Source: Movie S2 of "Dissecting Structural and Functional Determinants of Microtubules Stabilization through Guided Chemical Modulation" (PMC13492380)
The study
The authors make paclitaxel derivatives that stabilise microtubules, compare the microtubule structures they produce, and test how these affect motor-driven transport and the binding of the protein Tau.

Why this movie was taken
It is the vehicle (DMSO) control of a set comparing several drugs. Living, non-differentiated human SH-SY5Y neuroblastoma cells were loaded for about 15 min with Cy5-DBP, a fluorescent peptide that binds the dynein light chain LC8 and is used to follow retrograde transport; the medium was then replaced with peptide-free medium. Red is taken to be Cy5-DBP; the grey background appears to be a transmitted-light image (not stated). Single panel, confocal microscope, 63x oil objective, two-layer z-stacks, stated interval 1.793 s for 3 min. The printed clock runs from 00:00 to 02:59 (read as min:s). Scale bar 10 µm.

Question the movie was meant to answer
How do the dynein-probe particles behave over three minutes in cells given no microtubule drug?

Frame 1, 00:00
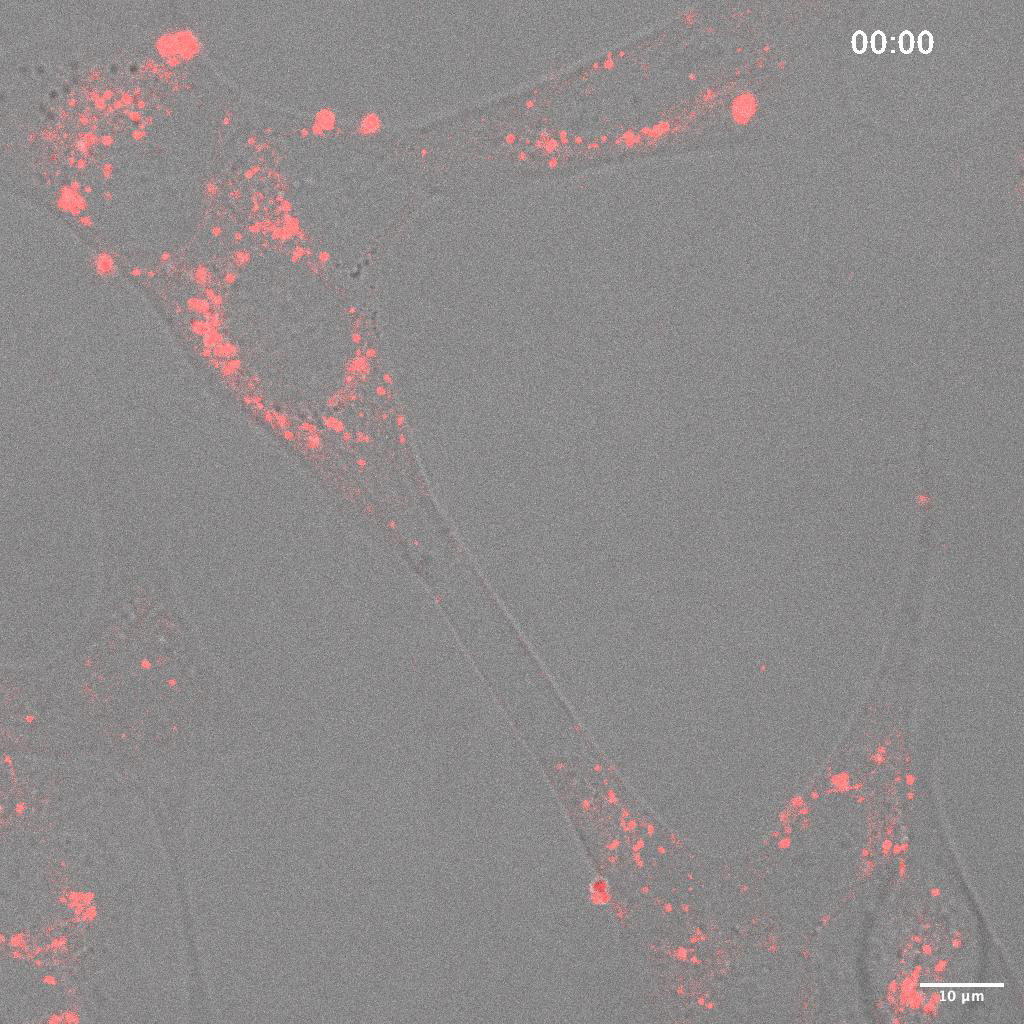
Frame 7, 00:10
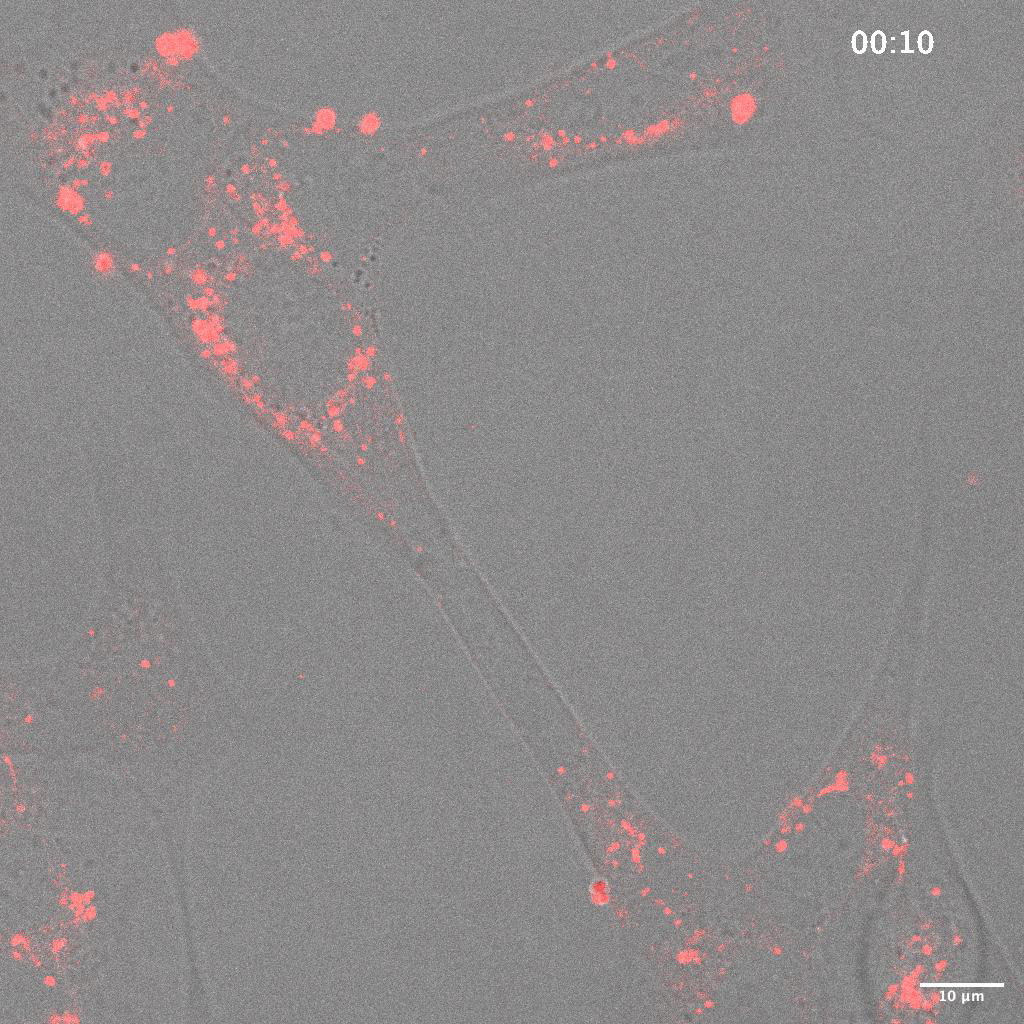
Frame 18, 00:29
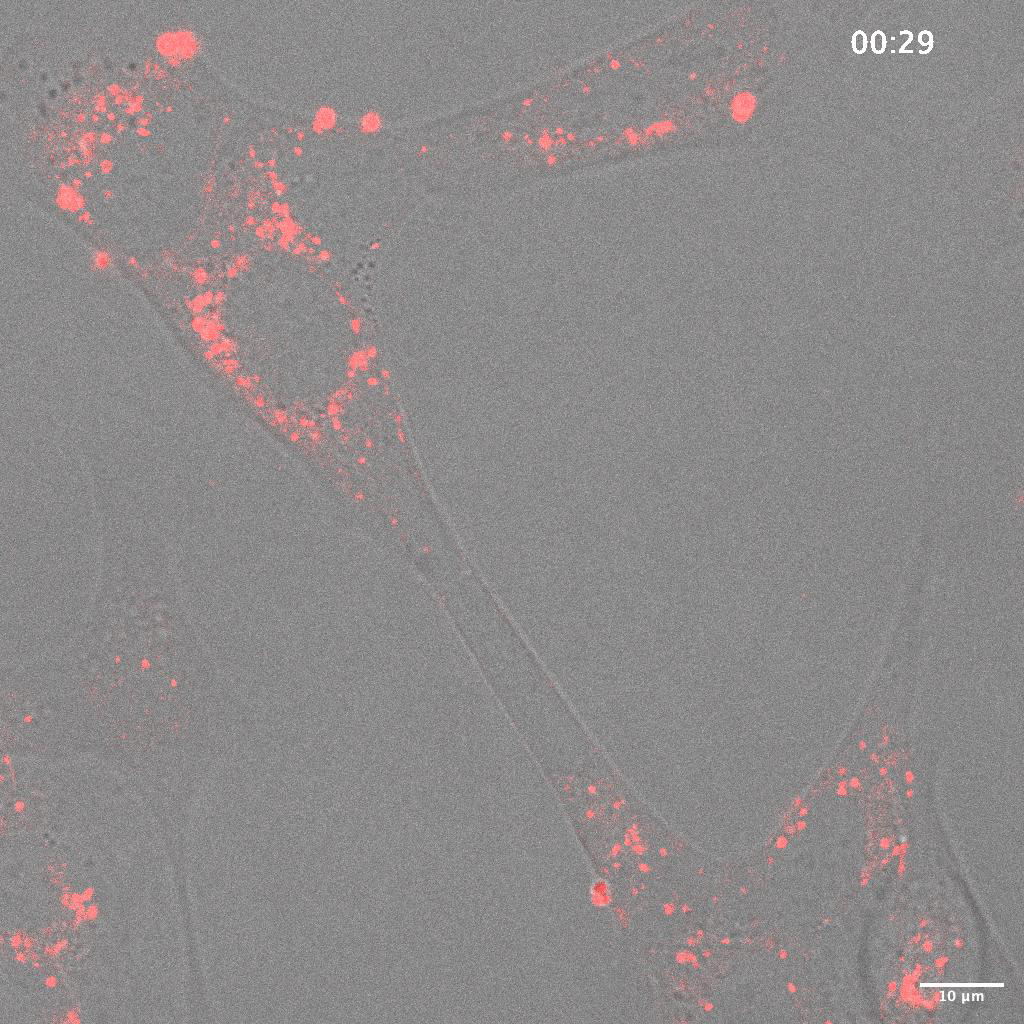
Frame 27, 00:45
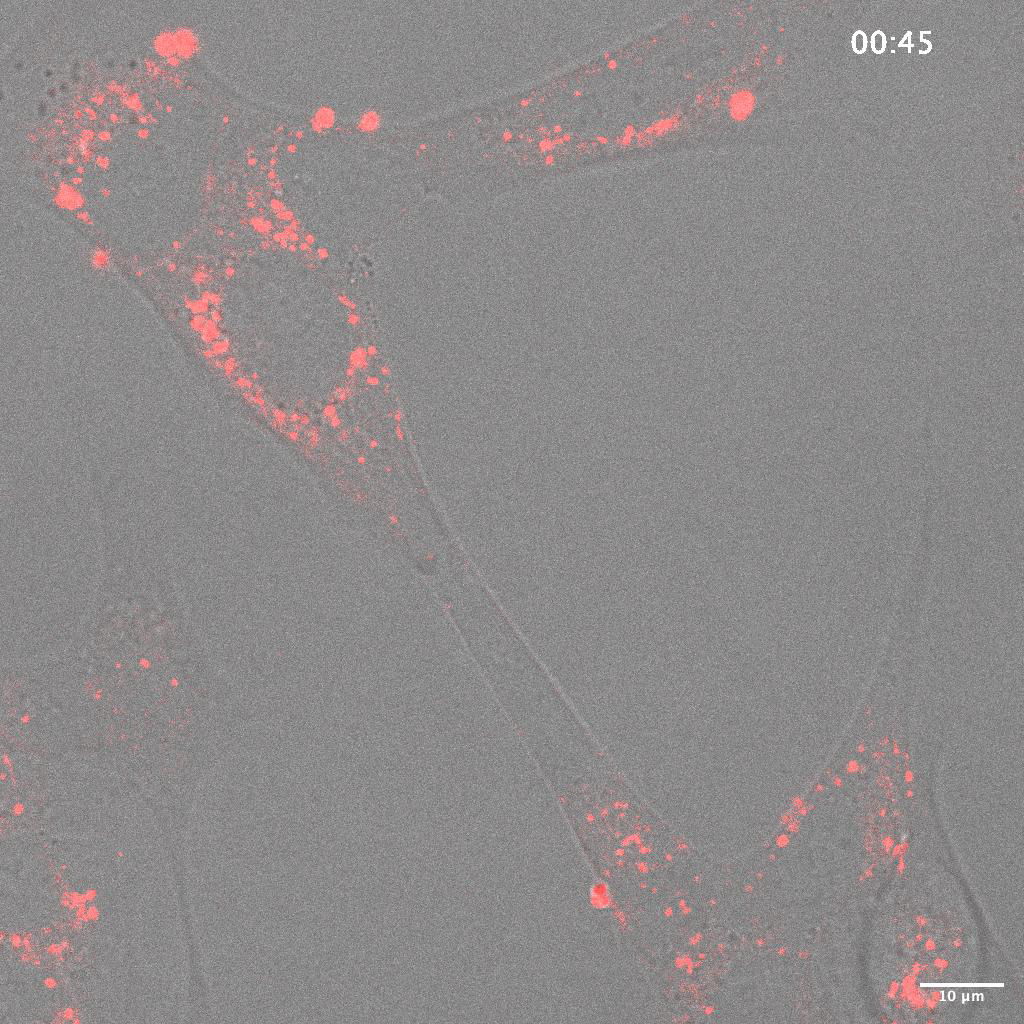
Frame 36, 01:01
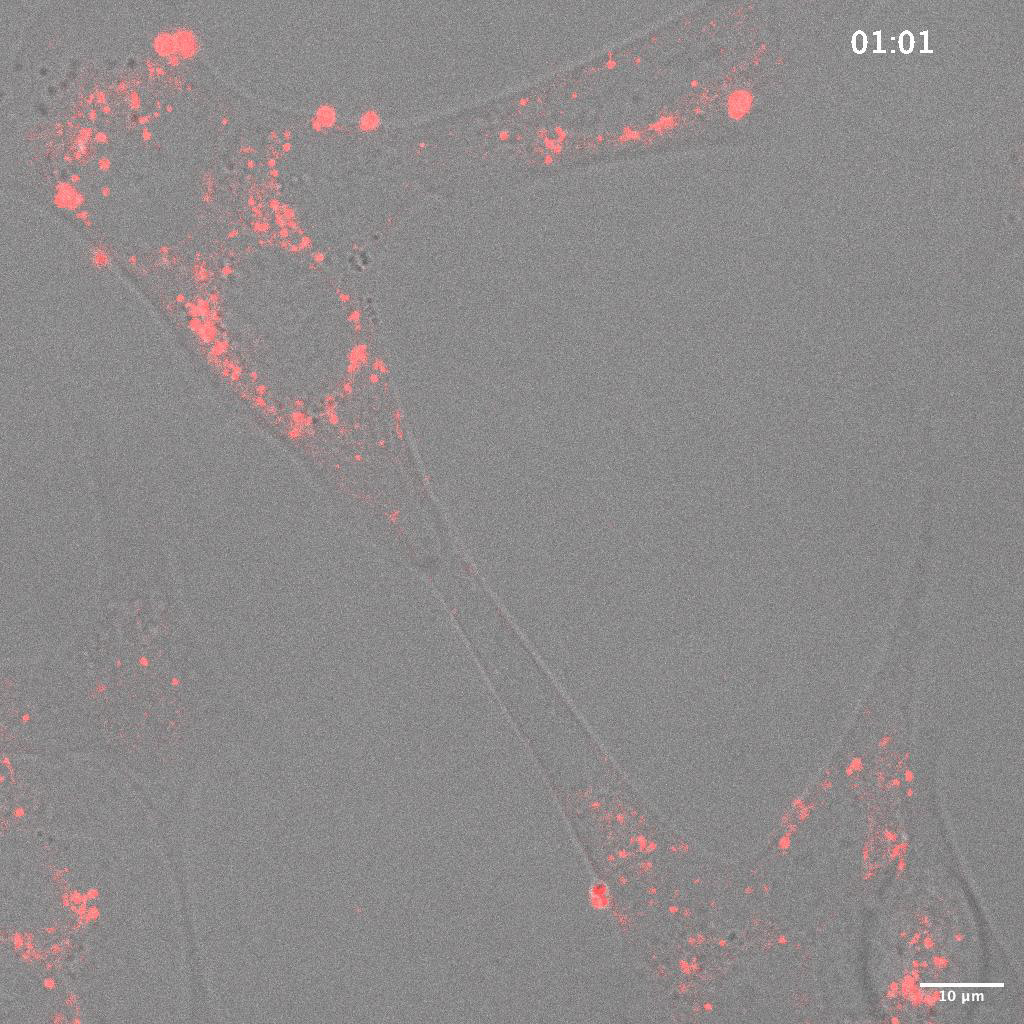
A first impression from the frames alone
The process drains into the lower cell while its far contact stays anchored, leaving a wedge shape. Seen: unlabelled texture and specks on both edges move toward the lower cell at about 0.05 to 0.07 µm/s throughout. The middle thins from about 6.5 to 4.5 µm, and nearly parallel edges become a wedge, narrow at the junction and wide at the lower cell. The dark junction and the punctum at the enlarged cell's base hardly move. Established: outflow without inflow must thin a process. Inference: the lower cell draws in its cytoplasm while its tip stays attached to the neighbour, so the flow does not cross the contact. Actomyosin contraction or motors sliding the microtubule array could drive it. The background does not predict this, and in the drug movies it could depend on microtubule stability.

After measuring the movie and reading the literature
Cell process flows toward one cell and tapers
In the one process of this kind seen (1 of 4 cell movies), the contents of a long process between two neuroblastoma cells slide toward the lower cell at up to about 4 µm per minute while it thins near the upper cell and widens near the lower one; whether material also enters through the far contact, and what drives the flow, are untested.

What is missing comes first: no cytoskeletal label, inhibitor or full z-stack exists for this movie, so the driver of the flow and conservation of volume are untested. Everything below concerns one process in one field.

A long process links the enlarged cell at upper left to the cell below. Over three minutes its contents move toward the lower cell. Transmitted texture and faint red specks travel together at both edges and the centre. Speed is near zero at the enlarged cell's tip, 0.060 µm/s about 7 µm along, peaks at 0.069 and falls to 0.018 near the base. Fixed features shift by at most 0.3 px, and no other large fast patch exists in the field. The upper part narrows from about 6.5 to 4.4-4.7 µm; the base widens from 9.8 to 12.0 µm. The first reader's observation is confirmed.

Flow and shape agree. The process thins where speed rises and swells where it falls, and a plane mass balance gives the same pattern (r=0.97). That value comes from overlapping positions in one process; magnitudes differ at some, and the sign is wrong at one. A review of neurite mechanics states the same rule (PMC6275320), so this is a new example of a known behaviour.

The closed anchor is unproven. One red spot moves over the dark mark toward the lower cell before it is lost, edge texture keeps emerging there, and outflow exceeds what narrowing near the tip supplies. Against this, texture just beyond the mark is static in two of three thirds, and unmeasured loss of height could supply the outflow. One spot inside the enlarged cell moves the other way, but texture there moves so only in the first half. A flow divide is therefore only a possibility.

The speed is about seven times that of dynein-driven microtubule flow in neurons, so microtubule sliding alone is unlikely. Actomyosin contraction or actin retrograde flow would fit. Edge brightness fell by about a fifth, so focus may bias widths slightly. My synthetic velocity control failed.

None of three other cell movies shows it, but none has an evident comparable process. The source passages read do not mention it; the Figure 3 image was not available.

A caution: 4 of 5 opened files contradict the listed file order and 5 of 5 fit alphabetical order. This movie may be S10 (Cy5-KBP, compound 1a), not the DMSO control, and needs checking before use as a baseline.

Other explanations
None of the first three is excluded.
1. Actin-type retrograde flow with assembly near the contact, plus slow narrowing (about 22 percent). For: steady 3.8-4 µm/min, faster than published microtubule flow; material keeps emerging near s=0. Against: the organelle front moves with the flow and the shape is not steady. No actin label.
2. Process sliding out from under or over the enlarged cell (about 12 percent alone; may contribute). For: abrupt velocity break near s=20, 1 spot passing the mark. Against: narrow end and mark stay together. Overlap not resolvable.
3. Dynein sliding of microtubules alone (about 3 percent). For: direction. Against: about seven times faster than 0.53 µm/min, in other cells.
4. Focus, height or stage artefact as the cause (about 3 percent). Against: fixed features move up to 0.3 px, process texture about 100 px. For a partial effect: edge brightness fell about 20 percent, so widths may be biased.
5. Drug effect: not testable; one field, label in doubt.

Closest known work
Nearest: PMC6275320 (opened), review of neurites as active fluids. Same: a rising velocity gradient along the neurite thins it and a falling one widens it; without added material it thins; growth cones retract in a fluid-like way when adhesion is lost. Differs: forward flow of about 25 µm/h (rearward about 125 µm/h in the growth cone periphery); here up to about 250 µm/h toward the cell, far end held at a neighbour. Left as new: only this one example in that geometry.
PMC11524947 (opened): active-fluid model of flow to a contractile zone. Same: convergent flow. Differs: no process drawn from a cell-cell contact in the passages read.
PMC9635824 (opened): dynein-driven retrograde microtubule flow, 0.53 µm/min. Same direction; differs in speed, cells and label.
Abstract openings only, not opened: PMC5705165 (contraction gives graded centripetal flow), PMC4549648 and PMC3164175, RhoA-linked neurite retraction.

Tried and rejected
Stage drift. Repeated frames. Flow map in three other cell movies: no match. The spot crossing the mark could not be joined with certainty to later spots at s=20-40. Flux at s=40 from the first report is dropped as overestimated, because two thirds there read about 0.01 µm/s; s=60 is used. Junction and debris patch shifts in a check disagree with direct tracking and were not used. Edge tracing below s=-100 jumps, so velocities there are less reliable. Synthetic velocity control failed. A first flow-map run gave no output and the first profile run stopped on an error; both rerun.

